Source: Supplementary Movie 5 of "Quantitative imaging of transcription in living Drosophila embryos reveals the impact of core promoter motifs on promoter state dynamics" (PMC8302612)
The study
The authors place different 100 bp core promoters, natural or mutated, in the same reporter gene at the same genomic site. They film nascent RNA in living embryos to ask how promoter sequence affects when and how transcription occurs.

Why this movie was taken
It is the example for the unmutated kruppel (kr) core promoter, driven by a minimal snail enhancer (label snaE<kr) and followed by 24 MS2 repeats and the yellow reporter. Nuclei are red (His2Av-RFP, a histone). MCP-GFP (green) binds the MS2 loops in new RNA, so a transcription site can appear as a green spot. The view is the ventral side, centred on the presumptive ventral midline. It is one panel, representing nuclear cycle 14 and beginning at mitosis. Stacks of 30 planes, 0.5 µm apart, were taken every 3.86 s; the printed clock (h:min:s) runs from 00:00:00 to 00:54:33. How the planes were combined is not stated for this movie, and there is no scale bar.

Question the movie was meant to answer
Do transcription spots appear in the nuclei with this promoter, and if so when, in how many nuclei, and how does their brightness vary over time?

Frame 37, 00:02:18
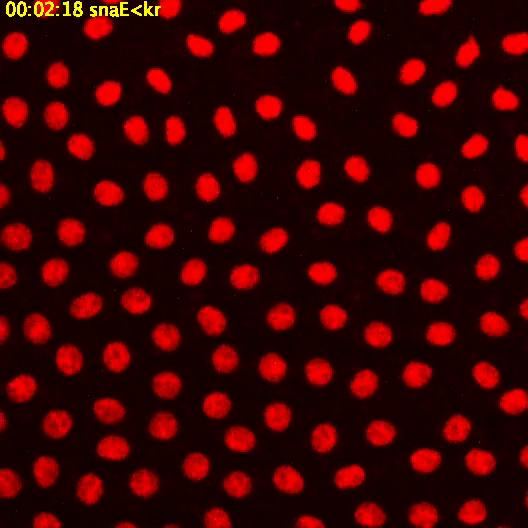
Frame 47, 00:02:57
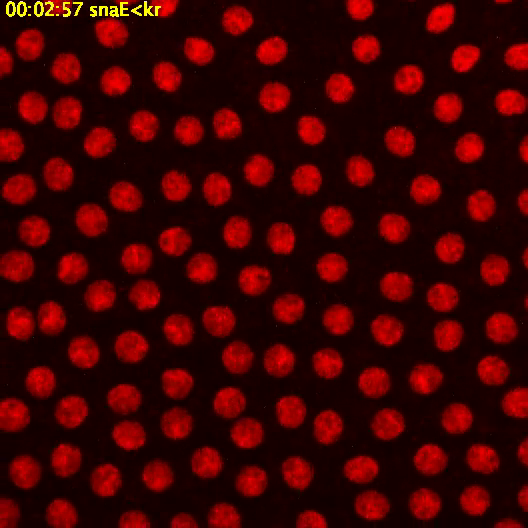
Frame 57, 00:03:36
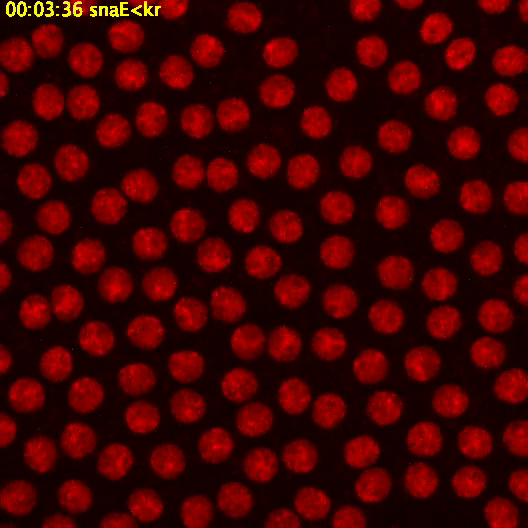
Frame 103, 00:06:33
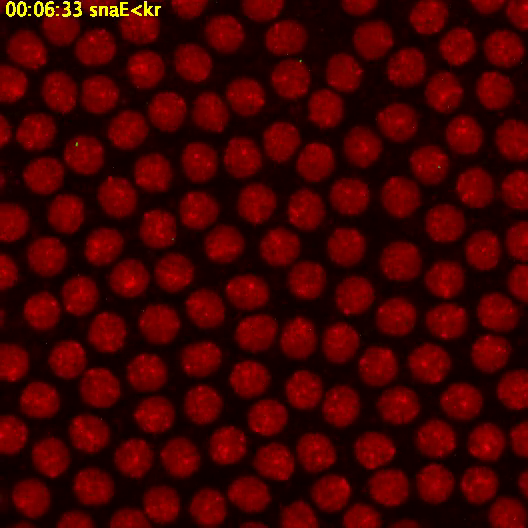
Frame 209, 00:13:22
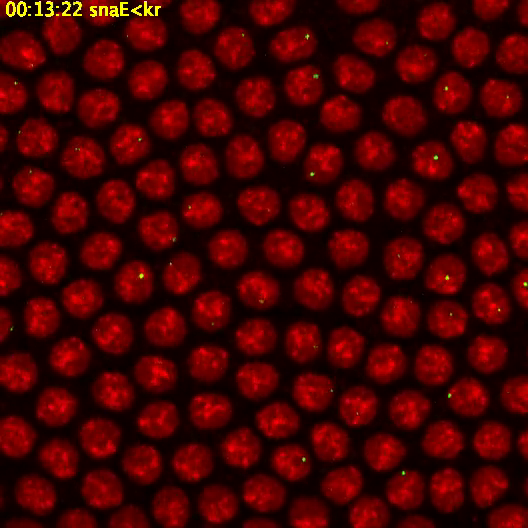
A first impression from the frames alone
Reporter onset does not follow the mitotic wave and roughly opposes it. Seen: the four nuclei active at 00:06:33 all lie in the half of the field where chromosomes separated latest, and nearly all the added spots at 00:07:43 are there too. Most spots at 00:09:15 are still on that side, while many earlier-dividing nuclei on the other side stay dark to 00:13:22. Anaphase differs across the field by only about a minute and a half, but onset differs by many minutes. Inference: time since mitosis is not what orders first firing. A spatial difference in activator input, or a slow locus-level step biased by position, more likely does. Tracing the field forward, the sparse region seems to include part of the later midline, which would be unexpected if onset simply followed peak Dorsal. That alignment is approximate. Uneven imaging depth or detection across a curved surface could produce the same bias.

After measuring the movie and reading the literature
Early spots lean one side, not anti-wave
In one fly embryo, 18 of the 19 tracked nuclei that switched on a reporter gene by 11 minutes lay on one side of a line across the field, but their timing neither clearly followed nor opposed the wave of division, and the lean was gone by about 17 minutes.

What could not be tested: raw z-depth, activator levels, mothers' activity before mitosis, and other unmutated kr embryos in this background. The cause of any spatial bias is therefore open.

After the last synchronous division each nucleus must restart the reporter. The first reader saw the earliest spots in the half that divided last and concluded that onset roughly opposes the mitotic wave.

The early counts hold. Four of four spots at 00:06:33 lie in the upper half, as do 12 of 17 persistent spots at 9.4 min; by 27 min it is 41 of 82. Timing anaphase in 62 mothers shows that the top divides last, while the middle and most of the bottom divide early. Early spots do not map onto that. By 11 min, 7 of 31 nuclei in the last-dividing band are active, against 12 of 62 in the early-dividing area; those 12 are split 11 of 25 in the middle and 1 of 37 at the bottom. Across 93 interior nuclei the rank correlation of onset with anaphase lies between -0.06 and 0.07. Opposition is not confirmed.

What remains is a brief lean: 18 of 56 nuclei active above y=312 against 1 of 37 below at 11 min. The line was picked after seeing the spots, near a hand-traced midline. A scan over all half-planes gives p=0.02 at 10.9 min and 0.04 at 12.9, but 0.37 at 8.0 and 0.85 at 16.9, uncorrected. At mid-field the split is not significant. Spot brightness during the lean does not differ by side, so poor detection is unlikely but not excluded.

None of four other movies shows significant opposition, and none repeats the early lean in interior nuclei, though white RNAi, kr-INR1 and Nelf-A RNAi each have some nominally significant spatial trend.

The reader's inference that time since mitosis does not order firing is weaker than it looks. Anaphase varies by under a minute, onset by many. An onset locked to anaphase plus an independent delay predicts rho of only 0.02. Power is low both ways: five minutes of opposition per minute of anaphase would be caught 40% of the time.

The broader idea, a slow variable step dominating onset, is published. The source models the gap as even random steps of about four minutes; Dufourt 2018 reports activator-dependent ordering and memory; a later paper states the stochastic lag directly. New here is only one embryo's brief one-sided lean, about as likely chance as not. Supplementary Fig. 6 was read by legend only.

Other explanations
1. Chance clustering among about 20 early nuclei (about 45% for the lean). For: uncorrected p 0.02-0.04, gone by 17 min, Moran's I 0.015 p=0.40, absent at 8 min, not reproduced in interior early nuclei of 4 of 4 other movies. Against: the 1/37.
2. Unequal activator input or inherited nc13 activity (about 20%, untested). For: same-lab reports of earlier activation at peak activators and in descendants of active mothers. Against: distance from the traced midline does not significantly order onset (rho 0.08-0.18, p>=0.06), although the sign is the expected one; a symmetric gradient does not predict a difference between flanks. The midline trace (y about 300-325) is a hand estimate from a check.
3. Depth or detection (about 10%). Against: red is brighter below (rho 0.41 with y); spot brightness is level with y at 8-13.4 min (rho 0.04, p=0.83); first peaks 78 above v 84 below; thresholds 7-40 agree. For: brightness medians do differ later, 42 upper v 54 lower at 13.4-18 min and 69 v 51 at 20-27, and green depth cannot be measured.
4. Real anti-wave order (about 5%). For: four of four first spots in the upper half. Against; power limited.
5. Edge truncation: explains the whole-field trend (rho with y 0.21 all, 0.06 interior at 27 min), not the early lean.

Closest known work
Nearest: PMC6281682 (Dufourt 2018, opened by keyword): same lab, snail enhancer transgenes; first activated nuclei lie where activators peak, late ones nearer the mesoderm border; descendants of active mothers activate sooner; gap modelled as slow transitions. Same: spatial and locus-level ordering of onset. Left as new: only a brief one-sided lean in one embryo.
PMC8302612 (source, opened): same movie; wide, variable post-mitotic gap.
PMC13120686 (opened by keyword): states that although divisions are synchronous, nuclei do not all activate together after mitosis, and that the lag is stochastic and set by cis-regulatory code. This is the general form of the reader's interpretation.
PMC8897465 (abstract only): mitotic bookmarking and memory.
PMC8722393 (abstract only): activation expands from ventral-most to lateral nuclei.
PMC3813724 (abstract only): mitotic waves.

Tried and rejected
Decondensation as the mitotic clock was noisier in the main movie (R2 0.56-0.65), so midzone clearing was used there. The other movies keep decondensation: R2 0.95-0.96 in the RNAi movies, 0.33-0.40 in kr-INR1 and sna+INR, so those two are weak wave tests. No opposition by quadratic surface, up-right axis (rho -0.02 to -0.15, p>=0.11, the sign of opposition but not significant) or half split. Midline distance and Moran's I failed. Sister pairing not attempted. 110 of about 130 nuclei tracked; an untracked raw-spot count gave the same lean. Positive case for the detector: persistent spots rise from 2 to 82.

